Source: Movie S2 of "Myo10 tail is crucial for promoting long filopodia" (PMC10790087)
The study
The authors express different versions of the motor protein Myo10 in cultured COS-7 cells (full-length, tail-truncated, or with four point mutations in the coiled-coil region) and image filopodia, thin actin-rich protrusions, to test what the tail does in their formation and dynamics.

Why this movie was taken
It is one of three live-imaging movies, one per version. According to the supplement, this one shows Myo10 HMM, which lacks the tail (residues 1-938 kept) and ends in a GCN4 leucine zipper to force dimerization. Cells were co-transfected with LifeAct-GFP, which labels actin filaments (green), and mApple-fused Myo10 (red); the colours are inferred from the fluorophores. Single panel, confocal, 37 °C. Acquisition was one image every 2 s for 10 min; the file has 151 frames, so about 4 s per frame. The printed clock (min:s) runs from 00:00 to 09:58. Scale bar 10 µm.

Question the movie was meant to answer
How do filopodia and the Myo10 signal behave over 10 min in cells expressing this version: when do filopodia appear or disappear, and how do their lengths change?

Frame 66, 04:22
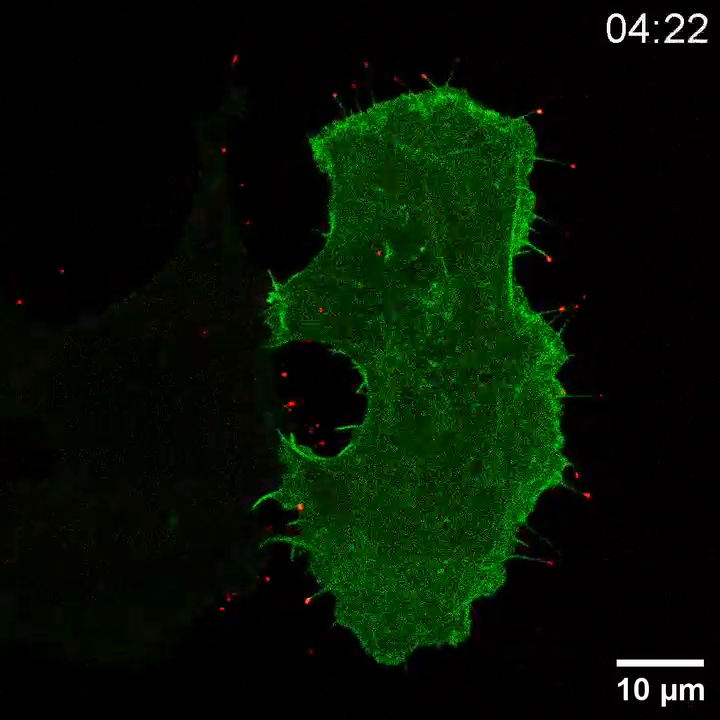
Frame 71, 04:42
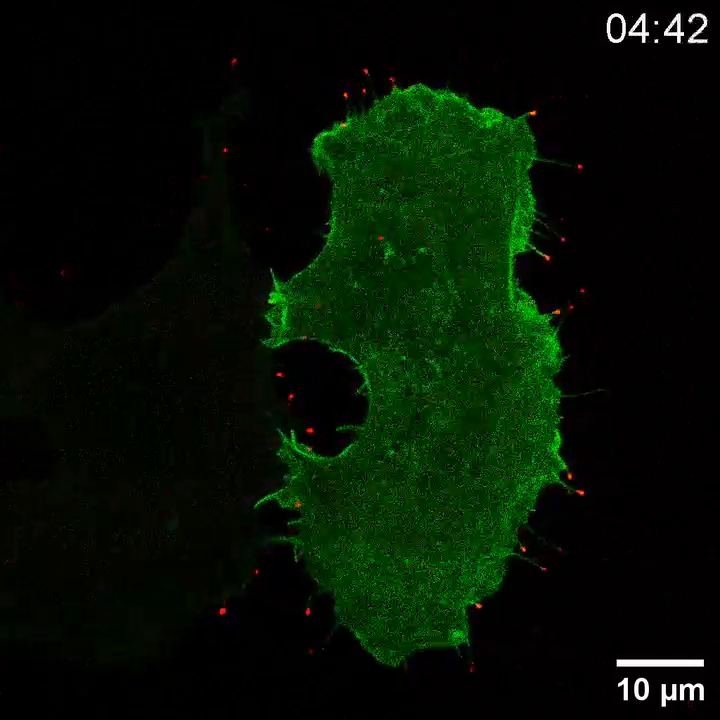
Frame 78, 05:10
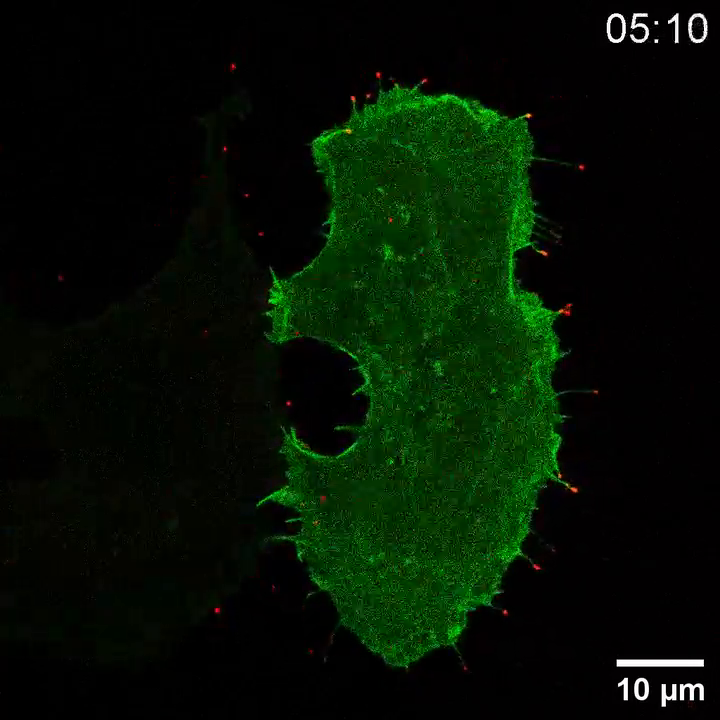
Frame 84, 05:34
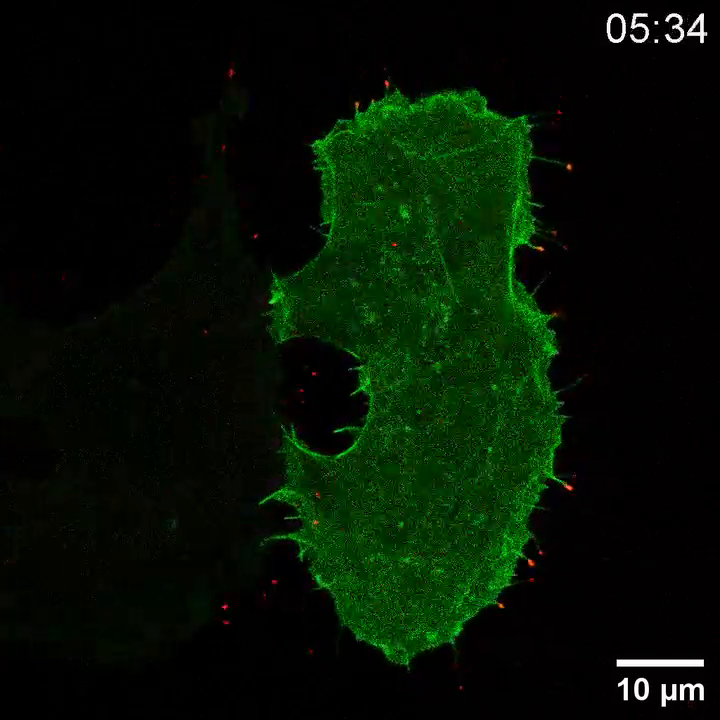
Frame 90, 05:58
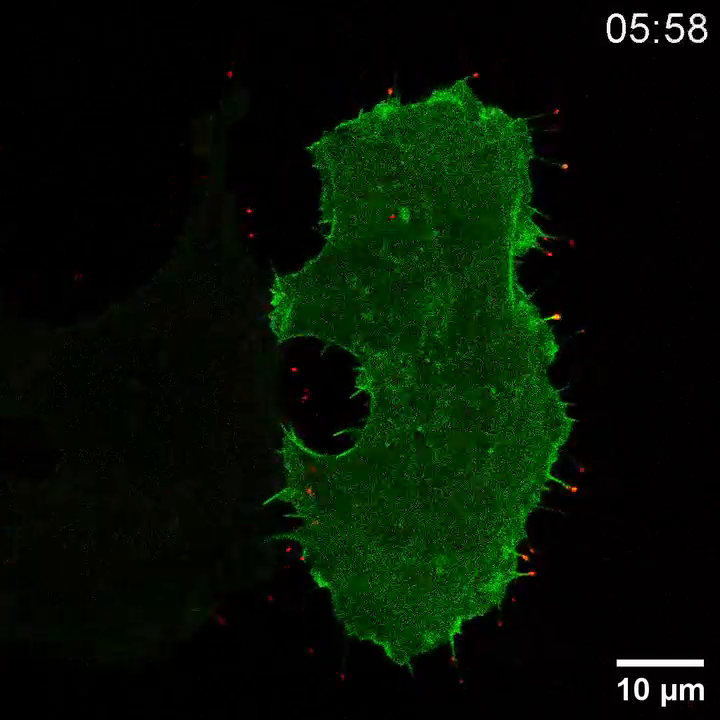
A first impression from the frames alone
A single capped filopodium can be followed for about 4 min: brief growth, then long, nearly steady withdrawal with its cap in place. The tip that extends by 04:02 appears to be the same one seen at 04:34, 05:34, 06:18, 06:58, 07:50 and 08:18. It holds until about 05:26, then draws in by about 3.5 µm over nearly 3 min, roughly 1.2 µm/min, with Myo10 HMM visible in nearly every sampled frame. The corner filopodium above it does the same from about 02:34 to 05:10, about 4.7 µm at roughly 1.8 µm/min. The notes report these as separate episodes. Joined, they suggest an asymmetric cycle of a short burst and minutes of steady rearward drift. Established knowledge: a bundle with little tip assembly moves back at the retrograde flow rate. Inference: the motor stays parked on a stalled tip, so instability here would lie in failure to keep adding actin more than in loss of motor. Tips merging near 07:10-07:26 could break the link.

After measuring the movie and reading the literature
Capped filopodium extends once, then slowly draws back
In one filmed cell, a thin protrusion carrying tail-less Myo10 at its tip grew for about a minute and then drew back about 3.7 micrometres over two minutes with the motor still at its tip, the same single extension and slow withdrawal that the source paper already shows for this version of the motor.

First, what could not be shown. The proposed cause, a motor parked on a tip that has stopped adding actin and drifts back with the bundle, needs actin flow in the same shaft. The compressed LifeAct texture gave no usable signal. A link to the missing tail came out negative: the control with full-length Myo10 has the same long withdrawals (6 of 6 tracks).

What is seen: in 2 of 2 hand-checked filopodia of one cell, a tip moves inward for 2 to 2.6 minutes with its red cap kept. The flagged tip can be followed without a gap from frame 60 to 107. It extends 1.8 µm in a minute, peaks near 04:56, then moves 3.7 µm inward in 128 s. The corner tip moves 5.4 µm inward in 156 s, but showed no clear burst before that. Because it withdrew while its neighbour extended, cell drift is not the cause.

Several details of the first reading are wrong. There is no hold until 05:26; the plateau is about 20 s. Withdrawal of the flagged tip is not one steady drift: 3.4 µm/min for 28 s, then 1.45. Extension is about as fast as withdrawal. The base advances 1.4 µm late on, so the cell edge comes to meet the tip. The claimed identity to 08:18 fails: at frames 106-110 a second capped tip arrives and the old spot fades, the risk the reader had named.

Among automatic tracks in this cell that show both phases, withdrawal lasted longer in 14 of 15, and in 6 of 6 to 33 of 40 as the link limit was varied. Speeds did not differ at any limit. The mutant movie gave one usable track. The finding therefore concerns duration, in one cell per construct.

Flow remains plausible. Rates of 24-35 nm/s for most of the withdrawal match the 31 nm/s rearward motion of Myo10 patches in HeLa filopodia, where patches moved with actin. The early fast phase needs something else, perhaps buckling or brief collapse.

The source paper already reports the pattern. Fig. 4A2 shows one short extension and one long slow withdrawal of a kept HMM punctum; 89.4% of HMM filopodia make one cycle, and the text says slow retraction follows fast elongation, for full-length Myo10 too. Nothing new is left in the main finding.

A side lead, brighter LifeAct at both withdrawing tips, was not significant when position-matched and is not claimed.

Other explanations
1) Tip replacement makes a false long track: TRUE for B after frame 106. For frames 60-105 one spot lies within 12 px and movement is smooth; same tip about 0.95.
2) Collapse, buckling or coiling rather than flow: possible for B at frames 78-85, when speed doubles and tip LifeAct climbs from 49 to about 119-159; about 0.3 for that phase. PMC11527427 suggests coiling or buckling for rearward snaps. Shape of the shaft is not resolved here.
3) Lamella swallowing the filopodium: about 1.4 µm of B's shortening, but the tip itself moved 3.7 µm inward in the image.
4) Whole-cell drift: unlikely; A withdrew while B extended (frames 60-75).
5) Codec or frozen frames: near-static frames only around 8-20. Compression does limit the shaft-flow test.
6) Linker bias creates the duration asymmetry: tested over four link limits; it weakens (6/6 to 33/40) but stays.

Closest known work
Nearest: PMC10790087 (source, opened): same construct, cell type and kymograph shape. Nothing is left as new in the main finding; only this individual filopodium is not described.
PMC6689027 (opened, passages): Myo10 patches move rearward at 31 nm/s in pulled filopodia and at the velocity of photoactivated actin; formin inhibition makes patches leave the tip. Differs: full-length Myo10, HeLa, patches leaving the tip.
PMC11527427 (opened, passages): Myo10 accumulation ceases when retraction begins; median retraction 110 nm/s; snaps, coiling or buckling discussed. Differs: U2OS, full-length.
PMC5651867 (opened, passages): tip Myo10 advances, slows, retracts, re-extends. Differs: full-length, multi-cycle.
PMC8960877 (opened, passages): shaft twist, buckling and retrograde flow; relevant to rival 2.
PMC5077179 (opened; no match for retrograde, rearward or retract). PMC5346999: search abstract only.

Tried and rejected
Shaft actin flow by correlating LifeAct profiles at lags of 2-4 frames: failed, neither confirms nor denies flow. HMM-specific asymmetry: rejected, FL shows it too. Speed asymmetry: absent at every link limit. Tip-actin rise as a general retraction sign: not significant when position-matched. Time-fraction contrast, withdrawing 66% of tip time in HMM vs 23% FL and 20% CC: one cell each, not pursued. Mask-distance length near the edge: discarded because the mask absorbs the shaft, replaced by shaft-width base finding.

